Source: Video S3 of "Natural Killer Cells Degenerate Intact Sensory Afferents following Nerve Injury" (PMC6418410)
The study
The authors ask how natural killer (NK) cells, a type of immune cell, interact with mouse sensory neurons of the dorsal root ganglion (DRG), in culture and after nerve injury.

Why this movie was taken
It is part of the live imaging of co-cultures. DRG neurons, probably from embryonic day 15 mice and cultured for one day, are filmed with NK cells from the spleens of adult NKp46-YFP mice, stimulated with IL-2 for 48 h and added just before imaging. Magenta: neurons, probably loaded with the calcium indicator rhodamine 3-AM (brighter when calcium rises). Green: YFP in NK cells. Grey: transmitted light (DIC). Single panel, single confocal plane. The printed clock runs from 0 to 90 min over 180 frames, so about 30 s per frame. Scale bar 50 µm. The movie number was worked out from file order; sister movies use adult neurons or the membrane dye DiI, so neuron age and magenta dye are not certain.

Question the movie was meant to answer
How do the NK cells behave around the neurons, and do the neurites' calcium signal and structure change over time, and if so where?

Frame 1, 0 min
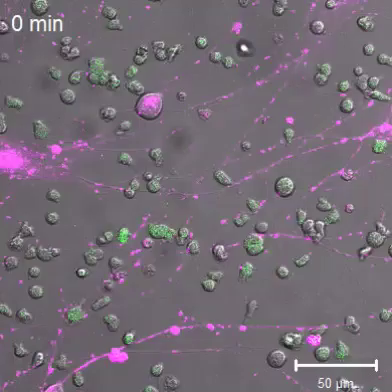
Sensory neurons from the dorsal root ganglion share this dish with IL-2-activated NK cells, and the experiment asks whether the immune cells attack the neurons' processes. NK cells crawl over possible targets and weigh activating against inhibitory ligands. If activation wins, they form a synapse and release perforin and granzyme. Other work shows that embryonic DRG neurons carry RAE1, a ligand for the NK receptor NKG2D, so these neurites are plausible targets. Perforin pores would let calcium in, and sustained calcium can activate calpains that dismantle the axon's cytoskeleton.

At time zero the neurons still have long neurites running between cell bodies, including a smooth-edged, rounded soma and a very bright cell body or cluster at the field's edge. The neuronal dye is already uneven, with bright swellings strung along thin processes and scattered labelled fragments. These may be normal varicosities, dye held in organelles, early damage, or processes leaving the single focal plane, so beading alone cannot be blamed on NK cells. NK cells, with variable YFP, lie scattered or clumped. Some are round and others elongated, as crawling lymphocytes are, and several already touch neurites. Whether those contacts last, and whether calcium rises beside them, needs later frames.

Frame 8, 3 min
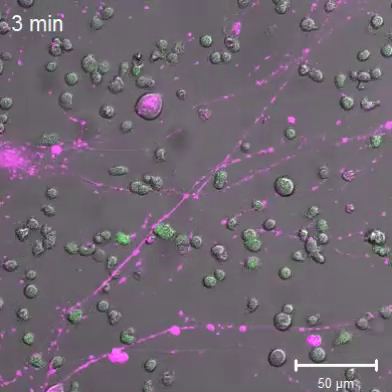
Separate neurites light up one after another, which fits calcium rising inside them better than movement. By 1 min a curved strand beneath an NK cluster carries signal over tens of micrometres, and by 3 min it has faded again. Between about 1 and 2 min a long diagonal strand, over 100 µm long, appears along nearly its whole length within one half-minute interval and then holds its course. That is far too fast for axon growth. The round soma and the large swellings of the lower neurite stay steady, so the plane of focus did not jump. A loose neurite pulled into the plane is still possible, because the unlit process is too thin to see in transmitted light and only scattered beads lay near its path.

A strongly YFP-positive NK cell stays close beside this strand, while others crawl, elongate and regroup within minutes. NK cells touch both strands, but the diagonal lights up along its length at once and not outward from a contact, so a trigger by any one NK cell is not shown. Nor is killing.

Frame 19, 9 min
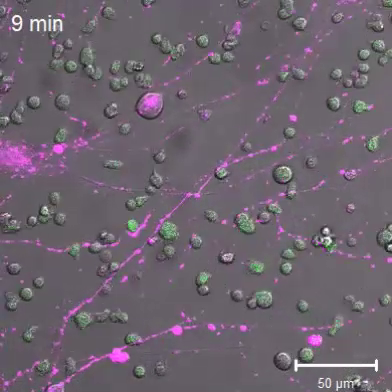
The NK cells are sampling neurites mainly through short contacts, with a few lasting ones, while more neurites gain signal around them. The strongly YFP-positive cell beside the long strand has stayed about six minutes, long enough for a synapse, yet the strand runs unbroken past it with no clear local brightening. Most others move on. A pair sitting on the thin neurite left of the central crossing separates, and the process still runs through, which argues against a cut there.

A second long process at the left gains signal from about 4 min, peaks near 5 min, then loses about half of it while keeping its course. A rise and fall along a fixed line fits a calcium transient. On the right, thin neurites emerge by 7 min and take a kinked course among NK cells by 9 min; the bending suggests traction on slack processes, perhaps with a calcium rise as well, as one branch fades while its neighbour brightens. The round soma and the large swellings on the lower neurite hold steady, so neither general calcium overload nor new fragmentation is evident. A refractile clump arriving with a YFP-positive cell is probably dying cells; its origin is unclear.

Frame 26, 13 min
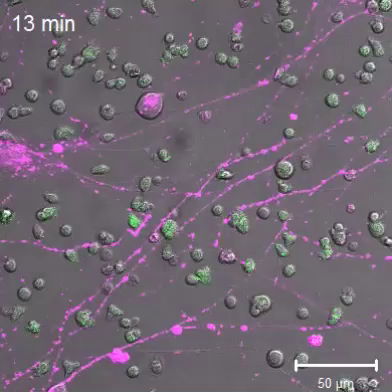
Several neurites brighten nearly together, probably because calcium rises in them. Between about 11 and 13 min a thick neurite on the right, one through the centre and another running past the round soma fill in along lines already marked by beads. The thick right-hand neurite brightens about 1.7-fold in little more than a minute, in all parts of its length at once, and its beads stay where they were. That is what a calcium rise along a fixed process would do; a process sliding into the plane should shift. The soma and free dye-filled bodies stay steady. NK cells look slightly more YFP-bright in the same minutes, so a small focus shift may add to the effect. Much of the brightened length has no NK cell on it.

The original diagonal strand goes the other way, becoming thinner and patchier beside a large YFP-positive NK cell and further along, as a parallel process emerges. Its beads stay aligned, so this could be falling calcium, early local damage or the strand leaving the plane. The strongly YFP-positive cell holding a hooked neurite piece stays put, whereas most other NK cells keep crawling and re-pairing. The refractile clump has left the neurite and lost its bright look, which weakens my earlier reading of dying cells.

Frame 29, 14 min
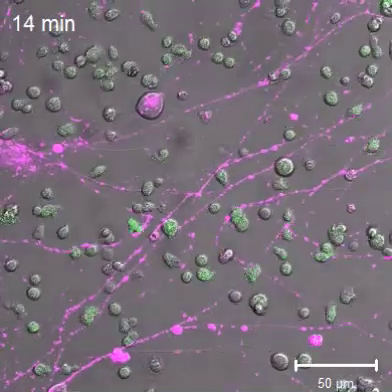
The thick right-hand neurite is giving back part of the signal it had just gained, as a calcium transient would. About a fifth of its brightness is lost within a minute and a half of the peak, gradually along most of its length, and it keeps its course, beads and continuity, so this is not severing. YFP in the NK cells does not fall with it, so a drift of the whole field out of focus is unlikely, though this one process could still be sinking. The NK pair at its near end stays, but dimming along the whole process, well beyond the pair, gives no sign of damage spreading from that contact.

Most NK cells are still brief visitors. The one beside the dye-filled, granular cell crawls away within a minute, and another turns and rounds up against the central neurite, which remains unbroken. The strongly YFP-positive cell becomes more irregular while keeping its hold, and its hooked neurite piece looks fainter and less complete. The end of the left-hand process leading toward it also fades beside other NK cells, possibly from pulling, falling calcium or early local loss.

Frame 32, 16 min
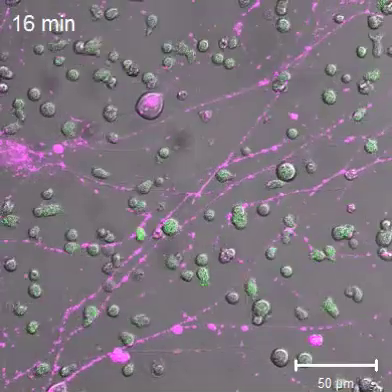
The NK cells are still mostly patrolling, and the neurites are redistributing signal without clear breaks. The oblique branch running up from the central crossing fills in from scattered beads to a nearly continuous line within about a minute, as NK cells regroup at its upper end. Its beads already marked the route, so it did not grow; a local calcium rise or NK pulling on the branch could each explain it. Meanwhile the far end of the lower neurite and a fine side branch below the thick right-hand process fade. Opposite changes in different neurites, with a nearly steady soma, argue against a culture-wide calcium rise.

The strongly YFP-positive cell does not stay anchored: it slides about 5 µm along its hooked neurite and contracts into a compact body. The hook persists, which weakens my suggestion of early loss there. The paired NK cells on the thin right-hand neurite spread apart along it, yet beads remain on both sides. This looks like sampling along a neurite; severing is not shown.

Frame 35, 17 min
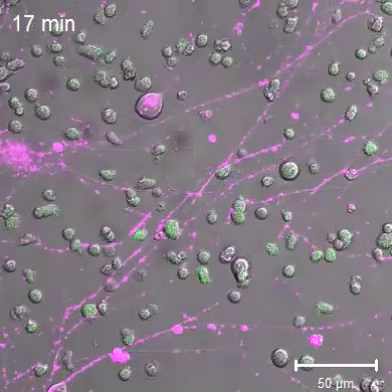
The most localised change is on the hooked neurite beneath the strongly YFP-positive NK cell: its short arm fills from separate pieces into a thick, nearly continuous strip within about a minute. The NK cell, compact at 16 min, flattens at the strip's end. The dye signal here had fallen by more than half between 13 and 15 min while the cell lay over the hook, and now recovers only part of that as the cell slides to the end. Uncovering of the strip by the NK cell therefore explains much of the change, with traction possible; a new calcium rise under the contact is not shown. The contact is still the one to follow, and the filling counts against loss of the hook so far.

Elsewhere, NK cells still slide along or round up on neurites that stay continuous. The cell by the central neurite now presses onto it without a gap, and the pair at the thick right-hand neurite's end stays put.

A large round cell travels about 20 µm in half a minute and meets an elongated NK cell, too fast for ordinary lymphocyte crawling, so it was probably floating or rolling. A dye-filled sphere also appears abruptly off the neurites. It is probably a drifting bleb or fragment; nothing shows it being shed nearby.

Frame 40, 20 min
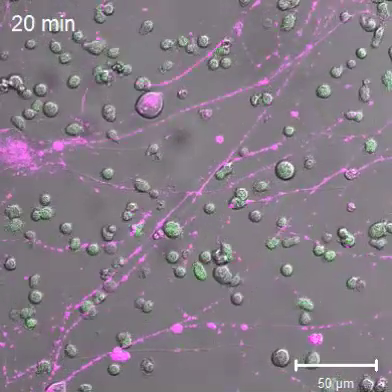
A whole neurite lights up abruptly beside the round soma, probably from a calcium rise. The curved process, about 50 µm long, runs from the NK cell on top of the soma to an NK group. It is absent until about 19 min and then appears along nearly its full length within one half-minute interval, already beaded and in its final place. That is too fast for growth, and the soma and NK cells stay in focus. A slack process pulled into the plane remains possible, since NK cells sit at both ends. The process below the soma fills more gradually, ending as a nearly continuous line.

The strongly YFP-positive NK cell shifts up onto its hooked neurite, whose thick strip becomes patchy clumps beneath it. This weakens my reading that filling argued against loss: local fragmentation is plausible, though bunching or covering by the cell would look similar.

At the right-hand neurite's near end, the NK pair rearranges as the neurite bows and then straightens, while the short piece beyond them shrinks to beads. The main process stays continuous, which suggests tugging rather than spreading degeneration.

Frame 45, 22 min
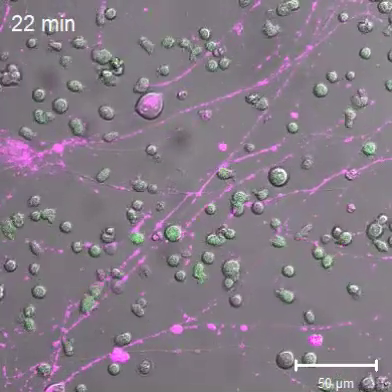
The NK cells keep probing while neurites gain and lose signal in opposite directions, as separate calcium rises and falls would make them do. Over about two minutes, the curved neurite from the round soma thins without leaving its course, and its far half, next to the NK group, largely disappears. A falling calcium transient fits; local damage or a small move out of the plane are alternatives, but no cut end is resolved and the soma stays nearly steady. Meanwhile, a beaded process parallel to the central neurite fills in over tens of micrometres, mostly in the last half minute, as the oblique branch above the crossing thins to beads.

The strongly YFP-positive NK cell slides back toward the hook's lower end and rounds up, leaving a coherent strip behind. This weakens my suggestion of fragmentation beneath it; reversible bunching or cell overlap fits better.

A round cell joins the pair at the thick right-hand neurite's end and settles against the neurite, which stays continuous beyond it. The number of contacts there is rising, without visible spreading degeneration.

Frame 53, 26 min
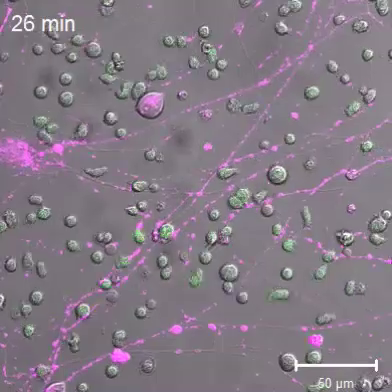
Several neurites now shrink to strings of beads, mostly after 25 min. The central neurite, the right-hand branch from its crossing and the long upper diagonal all thin, and the curved process by the round soma is nearly gone. For the central neurite this ends more than 20 minutes of raised signal. Beading like this fits early axon fragmentation after prolonged calcium, but it also reaches stretches no NK cell touches, so calcium simply falling or a shift in focus remains at least as likely. Two processes go the other way. The thick right-hand neurite flashes along much of its length for about half a minute near 22 to 23 min, with its beads unmoved, probably a second calcium transient. The kinked lower right-hand neurite at least doubles its signal between 24 and 26 min where NK cells, including a refractile clump, sit on it. The soma changes little.

The most local change is where the large round YFP-positive NK cell sits at the central neurite's lower end. It becomes irregular as the small dye-filled body beside it grows into brighter clumps around its edge, possibly neurite blebbing or bunching under traction. This contact now deserves following. The strongly YFP-positive cell holds its place, but its hook shortens to pieces, so my "coherent strip" did not last.

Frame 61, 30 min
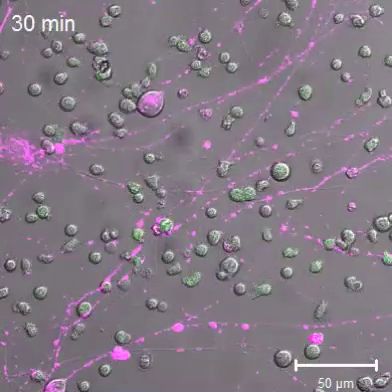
The lower right-hand neurite now breaks beneath NK cells, the most local injury so far. It is brightest and unbroken at 27 to 28 min, when a refractile NK pair extends down onto it. By 30 min its signal stops beside that pair and a small round body, with lit neurite on both sides. A local calcium rise followed by a break is the order expected if NK cells injure an axon (PMC7047751), but the two cannot be tied to a perforin hit here, and pulling could also part a thin process. The gap must persist.

The central neurite network is also losing continuity. The stretch running up from the crossing falls to about half its brightness over 25 to 30 min until mostly aligned beads remain, while the upper diagonal, the large swellings of the lower neurite and the round soma hold. That makes a uniform shift in focus less likely; falling calcium, a local drop out of plane or damage remain possible. An NK cell sits at the crossing's upper end, but the fading extends well beyond it.

The large YFP-positive NK cell by the central neurite has dye-filled blebs around much of its edge, fullest near 28 min and still there at 30 min. Membrane blebbing from injured neurite is plausible, as is debris gathered by the cell. More NK cells gather at the round soma, with no visible response there.

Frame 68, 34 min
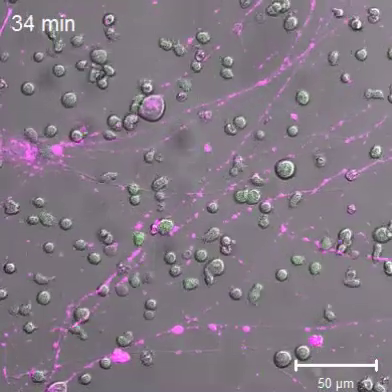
The damage reading gains ground on the lower right-hand neurite. Its gap, first seen at 30 min, stays open: about 10 µm without signal beside a small round body, while NK cells still sit along it. The near stretch remains a strand. The far stretch fades at 31 min, then returns by 33 to 34 min brighter than before and ends bluntly at the gap. Fading and return of the far side could be a calcium rise spreading from an injured end, or a slight move of the loose end through the plane.

The round soma changes too: as NK cells press against it, its pointed outline softens and its dye falls by about a third between 31 and 34 min. That is not a calcium rise. Falling calcium, dye loss or a lift of the cell body from the plane could explain it.

The large YFP-positive NK cell by the central neurite keeps its place and becomes smoother and rounder, as the dye-filled blebs shrink from most of its rim to clumps on opposite sides. The lasting contact still fits local injury, but the blebs are not spreading; regathered debris or cell overlap remains possible. The neurites above it stay as aligned beads, with no recovery over four minutes. The touching NK pair on the thick right-hand neurite separates into two rounder bodies, while the neurite still runs on beyond them.

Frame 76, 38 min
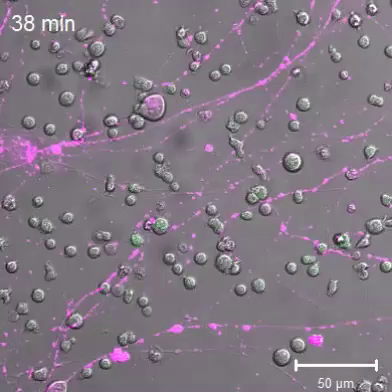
The thick right-hand neurite brightens again, probably a third calcium transient. At 35 to 36 min it gains about a third in signal along tens of micrometres, its beads stay where they were, a fine side branch shows briefly, and by 38 min the gain is gone. YFP in the NK cells does not rise with it, so a field-wide focus shift is unlikely. Its NK pair rotates and packs together without severing it. The upper diagonal also recovers, so its earlier beading at 26 min was not irreversible fragmentation: from 34 min it fills into a nearly continuous strand past the round soma, which holds its lowered level.

The central network does not recover, and the branch descending from the upper right loses still more beads beside an elongated NK cell. Local degeneration remains possible there. The large YFP-positive cell keeps its place, with dye-filled debris mainly on one side.

On the lower right-hand neurite, two touching cells draw into one compact, highly refractile body, later carrying YFP and a dye spot. This is probably a dying or tightly engaged cell pair. The gap beside the small round body, open since about 30 min, is still about 10 µm wide and the far end has not moved, so a cut is now more likely than displacement.

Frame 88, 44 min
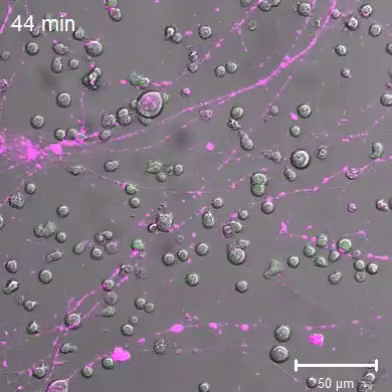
The NK cells and the lower right-hand neurite are changing most, and local injury gains ground there. The compact refractile body I called a dying or tightly engaged pair opens into a round, YFP-positive cell and a smaller partner, which ends as an ordinary-looking separate cell, so tight engagement fits better. As they part and other NK cells gather, the near side of the existing gap loses its continuous signal too, leaving dye spots by the YFP-positive cell and a lit stretch beyond them. With spots included, the interrupted length reaches roughly 25 µm. A side branch shows more clearly meanwhile. The far stretch stays bright and its end has not shifted in more than ten minutes, which favours a cut over a slack process drifting out of plane.

The large YFP-positive cell by the central neurite loses most of its YFP between about 41 and 43 min and turns irregular and granular. It may be dying and leaking YFP, so some earlier "neurite" blebs could have been its own debris; leaving the plane is the alternative.

The round soma rounds up further without brightening, and the upper diagonal holds.

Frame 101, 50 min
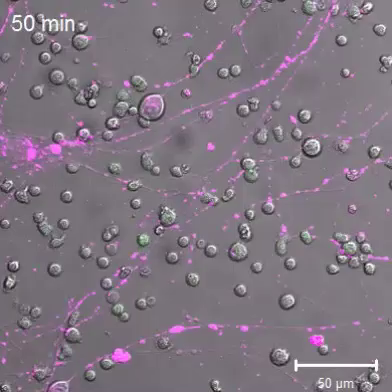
The NK cells are concentrating on the lower right-hand neurite, where local injury is now better supported. Loosely spaced cells draw into a tight cluster of about eight around a YFP-positive cell. The gap beneath them has not refilled, and by 50 min most of the near stretch has shrunk to spots, while the far side stays bright. Severing or degeneration fits, but the cluster could also have pulled the slack near part out of plane.

The round soma's dye almost vanishes at about 46 min and returns by 48 min, while its rim changes contrast in transmitted light. Loss and return this complete suggest the cell body lifting or being pushed out of the plane rather than a calcium change. In the same minutes a thin process leaving its tip is clear in transmitted light although it carries little dye, on about the course of the neurite that lit up at 19 min. A neurite can therefore lose its signal without being destroyed.

The strongly YFP-positive cell rounds up and pulls clear of its hook, which is reduced to clumps. The paired strands below it also break into shorter pieces late in the interval. The upper diagonal turns beaded again, but it has recovered before. The large YFP-positive cell by the central neurite becomes rounder and regains some YFP, so my suggestion that it was dying and leaking was probably wrong; reshaping or leaving the plane fits better.

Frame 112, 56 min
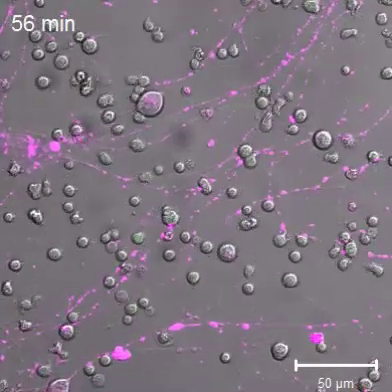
The NK cells are dispersing from the lower right-hand neurite, and severing there gains support. Between about 53 and 56 min, the tight cluster loosens, leaving a smaller group around the YFP-positive cell with a few dye clumps. As the cells leave, the far stretch is seen to stop at the same blunt end it has had since the early thirties, and nothing rejoins it. This weakens my suggestion that the cluster was just holding the near part out of plane, although a process pulled apart mechanically would look the same.

The upper diagonal thins to separated beads, mainly after 53 min, and the process leaving the bright cell body at the field's edge also fades. Much of this has no NK contact. Neuronal dye and the YFP of the NK cells both drop across the dish in these minutes, so loss of focus or bleaching contributes and the fading cannot be read as degeneration by itself; the lower neurite's large swellings hold.

Beneath the large YFP-positive cell by the central neurite, a small body becomes dye-rich, probably from collected neurite debris or dye uptake by a damaged cell. The branch beside the crossing's NK pair becomes clumpier instead of clearing. More NK cells crowd the round soma, without a calcium rise there.

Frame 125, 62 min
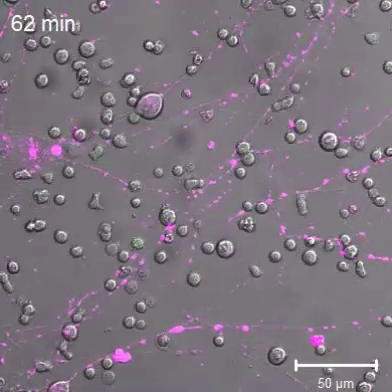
The lower right-hand neurite is now splitting into two fates: the gap holds, but part of the degenerating-looking side comes back. By about 59 to 62 min, a patchy strand again runs from the dye clump toward the YFP-positive NK cell, with NK cells along it. This corrects my reading of that side as mostly lost; displacement from the plane or fluctuating calcium probably explained much of its beading. The far stretch still ends bluntly and has not visibly retracted, so local severing remains plausible there. The NK cell touching the dye clump at 56 min elongates and crawls about 20 µm to the next neurite, leaving the clump behind, an ordinary patrolling speed.

At the central crossing, the branch on one side of the YFP-positive pair loses its beads by about 58 min while a bright clump builds on the other, and another NK cell joins. Traction or local fragmentation fits.

The upper diagonal and the process above the round soma fade further. The soma keeps its form under its NK contacts, but its dye slips by about another quarter, so falling calcium, dye loss or drift affects it as well. The process from its tip is still visible in transmitted light although almost unlit.

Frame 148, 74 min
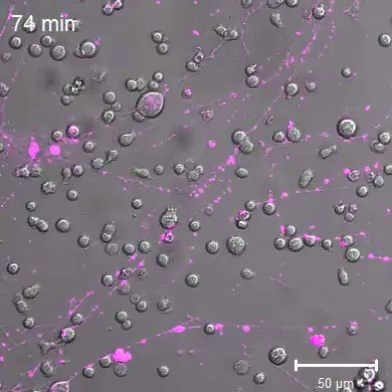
The thick right-hand neurite is now losing continuity beside NK cells. Its far stretch holds as a strand until about 70 min, then a refractile, tightly packed cell group reaches it and the strand becomes separate clumps and beads by 74 min. The stretch toward the near-end NK pair keeps its beaded course. Local injury fits, but earlier beading has reversed, so this needs to persist.

On the lower right-hand neurite, the YFP-positive NK cell slides off the dye clump after 72 min. The far end stays blunt and unretracted, so the gap has lasted more than forty minutes, supporting severing. NK cells line up along the patchy strand.

Between these two neurites, a granular cell cluster compacts and carries dye spots as the neurite piece beside it fades, probably gathering fragments. Below the crossing, rounded beads line the branch without rejoining.

The lower swollen neurite instead becomes more continuous with an NK cell against it, and the round soma shows no calcium rise, so contact alone does not predict damage.

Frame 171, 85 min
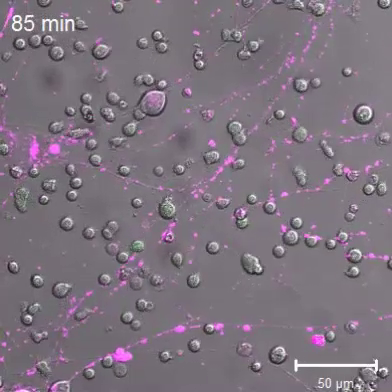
The neurites regain signal across the whole dish, so the damage reading weakens at two sites. Between about 74 and 80 min the network, the strands below it, the thick right-hand neurite, the soma and the YFP of the NK cells all brighten together. A change shared by two labels in different cells points to returning focus, not to repair or to a calcium rise. The thick right-hand neurite, clumped at 74 min, is again closely beaded along most of its length by about 81 min and stays so at 85. An elongated NK cell crosses it around 81 min and crawls off without leaving a gap, so my suggested injury there did not persist. Below the crossing, the separate beads merge into a thicker strip, correcting my note that they were not rejoining. A severed axon would not rejoin this fast.

On the lower right-hand neurite, the YFP-positive NK cell now abuts the far stretch, with dye along its edge toward the clump. It partly hides the gap, but no strand bridges it even with the better signal.

The large YFP-positive cell above the dye-rich body becomes smoother, which argues against its death; its clearer YFP is shared by other NK cells and proves little. The round soma brightens only with the rest of the field and then falls back.

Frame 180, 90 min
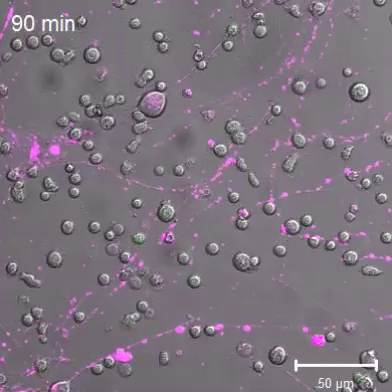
The NK cells end the movie still patrolling, and the neurites mostly keep their shape. The thick right-hand neurite holds its beaded course to 90 min. One NK cell leaves the dye clump near its far end after 86 min and crawls off, with no visible gap left behind. A second NK cell settles against the lower swollen neurite by about 87 min, yet the process and its swellings persist. Neuronal dye and NK-cell YFP dim slightly together at the end, so that loss is probably not biological. The irregular cell mass below the central network relaxes into a large rounded cell and a smaller one, probably a loosening pair.

On the lower right-hand neurite, the NK cell backs off the far stretch by a few micrometres and dye along its edge fades, so no bridge is seen. It still partly covers the gap, but the break has now lasted about an hour at one place, which makes severing likely though not proven.

The round soma smooths its outline without a sustained calcium rise. Over 90 minutes, damage is best supported at that one site. Elsewhere, signal that came and went along unmoved beads points to reversible calcium changes, with focus and dye loss adding to the late fading.

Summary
IL-2-activated NK cells crawl over sensory neurites, testing them for activating ligands. In other work, a rise in axonal calcium, through perforin pores or from internal stores, appears critical for local degeneration by NK cells (PMC7047751). Here most contacts last minutes. Individual neurites light up along tens of micrometres within half a minute to about a minute, at 2, 12 to 13, 19, 22 and 35 min, then dim over one to many minutes. In the best-resolved process the beads do not move, so calcium transients fit better than neurites sliding into focus. From about 25 min the central network and the strands below it break into beads. The clearest injury is on the lower right-hand neurite: it brightens at 25 to 28 min, breaks at 30 to 31 min beside a refractile NK pair, and keeps a gap of about 10 µm with a fixed far end to the end of the movie. The round soma keeps its form, but its dye falls by about a third between 31 and 34 min and further later.

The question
Partly. The NK cells patrol, slide along neurites, pair up and gather at particular sites. Neurites show repeated signal rises while the soma shows none, so calcium probably changes locally; the dye is not certain. In the sister movie of adult neurons, neurites that stay visible and still in transmitted light flare in the same way and fade into beads, which supports this. Total neuronal signal falls to about half between 16 and 90 min, mainly in thin neurites, but focus and dye loss contribute: dye and NK-cell YFP rise together at 74 to 80 min, and a process at the soma stays visible in transmitted light after losing its dye. Severing is best supported at the single gap. Flashes often light a whole process rather than spreading from a contact, and there is no neuron-only control, so NK cells cannot be named as their cause.

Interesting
1. The thick right-hand neurite flashes three times (about 12.5, 22.5 and 35.5 min) and survives, whereas the lower right-hand neurite brightens under an NK pair and breaks within minutes. Brief firing and pore-driven calcium entry may differ in duration or place. Confidence is moderate for the two courses, low for the cause. Repeat with a ratiometric calcium dye plus a membrane label, with and without perforin or NKG2D block.

2. NK-cell YFP falls to about a quarter, and NK movement declines by about a third, mostly in the first 25 min; many cells also look rounder late. In the sister adult movie YFP falls similarly but movement does not, so bleaching explains the YFP and not the slowing, which could be engagement with targets, light damage or culture conditions. Confidence is moderate. Track NK cells alone, with reduced illumination.

3. About eight NK cells gather around one YFP-positive cell at the gap by 50 min, some twenty minutes after it opened, then disperse. An injured neurite may recruit them; chance aggregation or adhesion is possible. Confidence is low, but the order makes the cluster a follower, not the cause, of the first break. Cut single neurites by laser and measure NK arrival, with and without chemokine-receptor blockade.

